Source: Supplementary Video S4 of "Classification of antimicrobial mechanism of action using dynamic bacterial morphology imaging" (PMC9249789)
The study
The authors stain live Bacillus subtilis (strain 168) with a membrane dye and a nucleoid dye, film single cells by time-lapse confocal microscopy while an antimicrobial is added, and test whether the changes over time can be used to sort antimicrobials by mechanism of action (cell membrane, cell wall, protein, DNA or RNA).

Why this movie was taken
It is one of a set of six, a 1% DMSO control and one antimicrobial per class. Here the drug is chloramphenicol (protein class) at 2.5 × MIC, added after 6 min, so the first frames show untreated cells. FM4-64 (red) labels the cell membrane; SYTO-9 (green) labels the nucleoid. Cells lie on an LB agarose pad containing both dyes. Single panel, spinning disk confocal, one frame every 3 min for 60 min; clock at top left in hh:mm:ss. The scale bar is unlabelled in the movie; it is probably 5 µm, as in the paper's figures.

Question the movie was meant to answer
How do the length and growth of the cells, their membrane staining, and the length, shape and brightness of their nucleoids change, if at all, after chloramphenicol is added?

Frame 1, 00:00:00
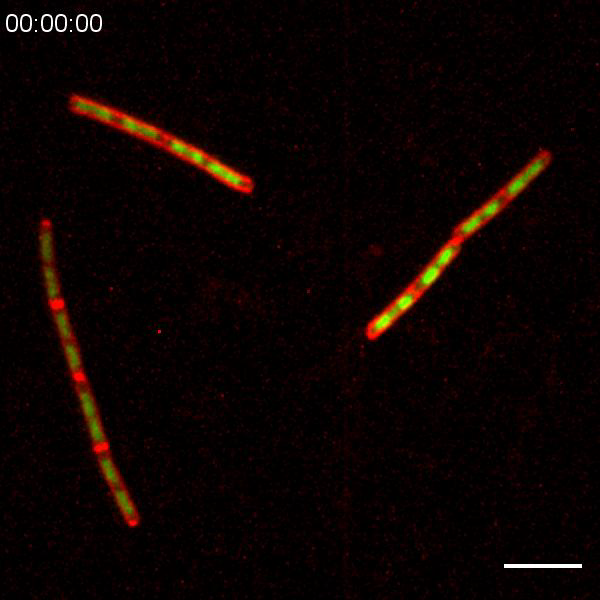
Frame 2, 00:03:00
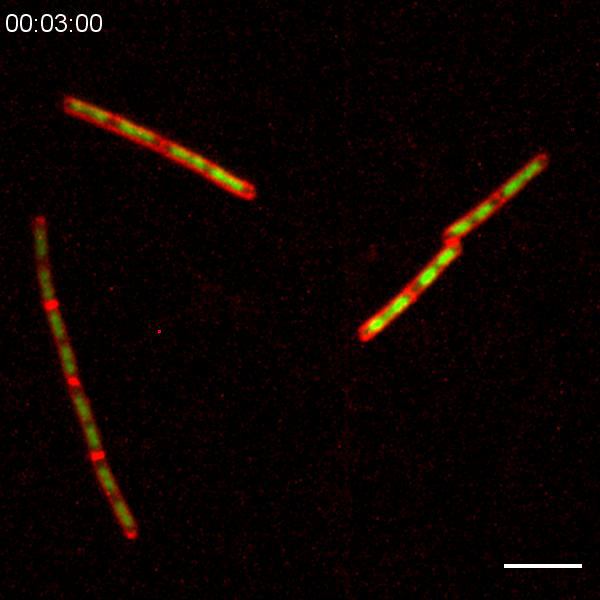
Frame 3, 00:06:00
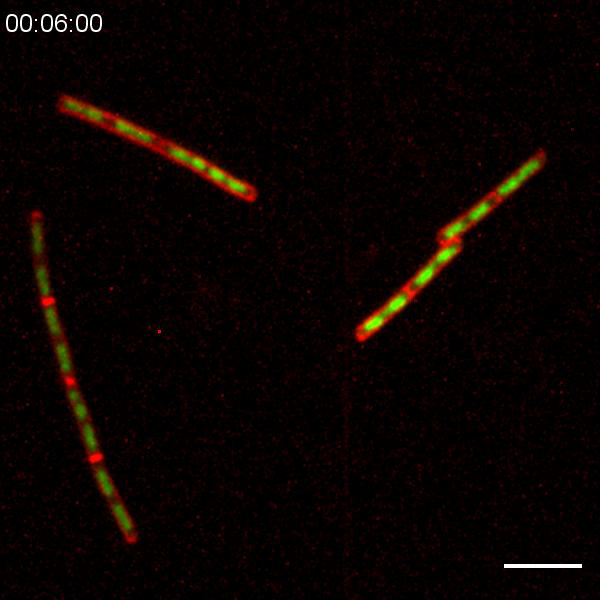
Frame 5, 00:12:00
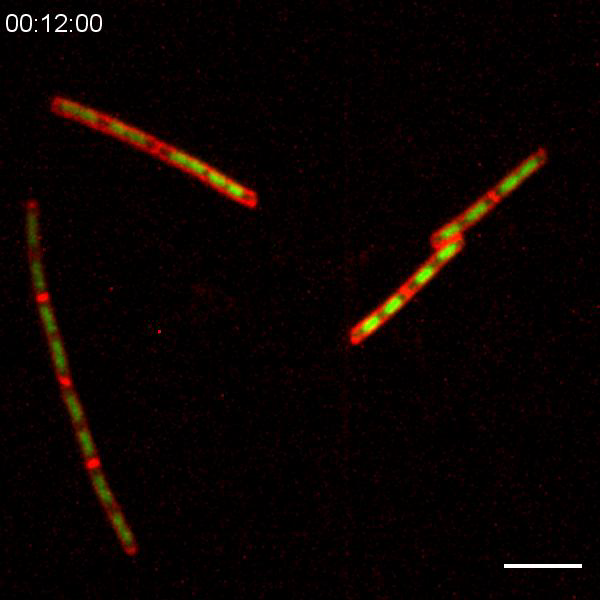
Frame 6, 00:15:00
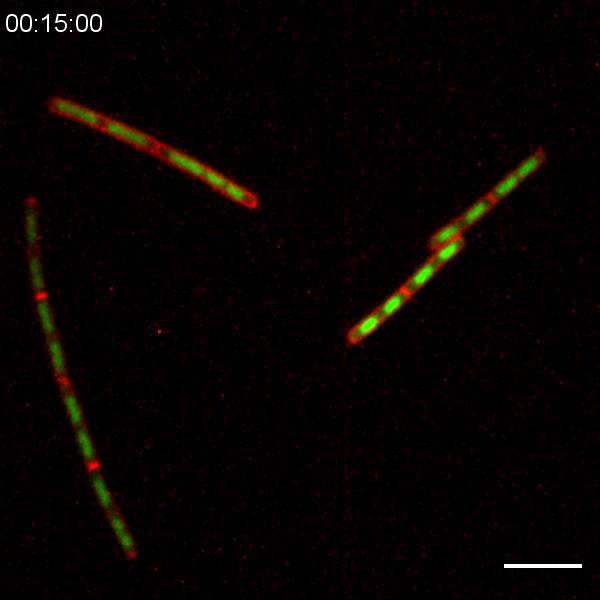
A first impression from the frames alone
SYTO-9 ranking of the cells reverses after chloramphenicol, even between touching sisters. Seen: at the start the lower right-hand cell and the upper rod are among the most strongly stained cells with both dyes, while the left-hand chain is the dimmest. By 51-60 min the upper rod and lower right-hand cell have nearly lost SYTO-9, while the upper right-hand cell and left-hand chain remain clearly stained. The right-hand sisters swap rank at roughly 39-48 min while lying side by side, so illumination, drug and pad dye are nearly the same for both. Established: SYTO-9 is a cationic dye, so its uptake can depend on membrane potential and efflux as well as on nucleic acid content. Inference: cells that load most dye early may be the ones that later depolarise, expel the dye or suffer light damage, so dye retention would report an individual physiological fate rather than DNA content or drug class. With so few cells, the link to initial staining may be chance.

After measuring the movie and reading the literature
Touching sister bacteria lose DNA dye separately
In one pair of touching Bacillus sisters treated with chloramphenicol, the cell that began brighter in a green DNA dye ended dimmer, and in the same movie one compartment dimmed for a single frame and recovered; the cause is untested.

What cannot be tested comes first. There is no potential dye, DNA reporter, light-dose series or raw stack, so the cause of dye loss stays inferred.

The swap itself is real in the one touching sister pair of this movie. The lower sister starts with 1.6 times the SYTO-9 of the upper and ends with 0.3, crossing between 33 and 36 min. The upper rod also fades almost fully, while the left chain brightens slightly. Clipping affects mainly the lower sister early and would hide part of its fall. The sisters lie together, so large differences in illumination, drug or pad dye are unlikely. The only touching pair measured elsewhere, with rifampin, briefly crossed but both cells then faded.

The idea that strongly stained cells are the ones that fail is weak. One half of the upper rod began dimmer than the upper sister and faded most. In rifampin a weakly stained cell went before brighter ones, and in DMSO the brightest rods stayed brightest. Initial FM4-64 separates fates here, narrowly and in four lineages, but not in ampicillin.

At 48 min both nucleoids in the distal half of the upper sister fall to about a third and return by 51 min, with the edge at a septum. DNA is unlikely to leave and return so fast. An automatic scan of all six movies finds this event and two in one ampicillin compartment, and none in DMSO, moxifloxacin or rifampin; CCCP is hardly testable. This suggests a changing cell state. Three measurements count against it: only 2 of 20 scored compartments do it; all three strong events are on odd frames; and whole-field brightness in this movie alternates by frame parity. Red also rises everywhere at 48 min, so its rise in the dipping compartment proves nothing. An acquisition rhythm remains possible.

CCCP removes SYTO-9 while DAPI still labels CCCP-treated cells, and static chloramphenicol cells keep DAPI nucleoids. A change in dye accumulation or fluorescence per cell is therefore the best account; whether potential, pH, efflux or light damage drives it is open.

The source already reports that half of chloramphenicol cells lose intensity, with large variability, and plots it (S2d,e). Some penicillin and ampicillin traces in Fig. 4b seem to recover, without comment. Transient independent potential changes are known in gonococci (PMC9847958). What remains is a small new case. Faster imaging with a potential reporter, HbsU-GFP and varied light would decide it.

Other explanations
Drug plus dye-sensitised light damage, heavier in strongly stained cells (35% as contributor). For: most FM4-64-rich cells fade first here and in S6. Against: in S2 the upper part of the least-red chain was first to fade; DMSO rods rich in both dyes keep SYTO-9. No dose series, so open.
Different drug effect or efflux (20%): untestable here.
Acquisition or parity effect (25% for the dips, 3% for the swap): all three strong dips are odd-frame; against, the dip is confined to one compartment and the 46-call scan finds none in DMSO or moxifloxacin. The swap is gradual over many frames.
Bleaching alone (5%): left chain rises 12-25%; refill from pad dye is possible but would not explain neighbours.
Focus or tilt (5%): membrane stays outlined, proximal half holds, stacks were said to be max-projected. Raw stacks absent.
Loss of DNA (5%): reversal and static DAPI argue against; no co-stain of these cells.
Chance link between staining and fate: likely, given four lineages.

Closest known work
Nearest: PMC9249789 (source, opened): same dye, drug and cell-to-cell variability of loss. Left as new: the swap within one touching pair, and a septum-bounded one-frame dip.
PMC9847958 (passages opened): single gonococci transiently de- or hyperpolarise for 1-2 min, uncorrelated with neighbours, by TMRM with a GFP control for movement; cites E. coli and B. subtilis. Differs in species, dye and drug.
PMC4829611 (passages opened): B. subtilis 168, says single-cell DiSC3(5) detects heterogeneous depolarisation; different dye, no reversal seen in the passages read.
PMC4337318 (passages opened): SYTO-9 loses 4-8% per 5 min, depending on cell state; bulk, other species.
PMC7406350, PMC6511025: search abstracts only.

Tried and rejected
Initial SYTO-9 as predictor: counter-examples here, in S6 and in DMSO. Initial FM4-64 as predictor: fits here and S6, fails in S2; no loss in DMSO. My earlier use of rising FM4-64 as specific to the dip: withdrawn, since red rose across the field. A weak S6 reversal was not retained: no S6 event passes the half-loss scan. Clipping, focus or bleaching as sole cause of the swap: unlikely. Formal correlation over movies not done, because contrast differs and cells are related.

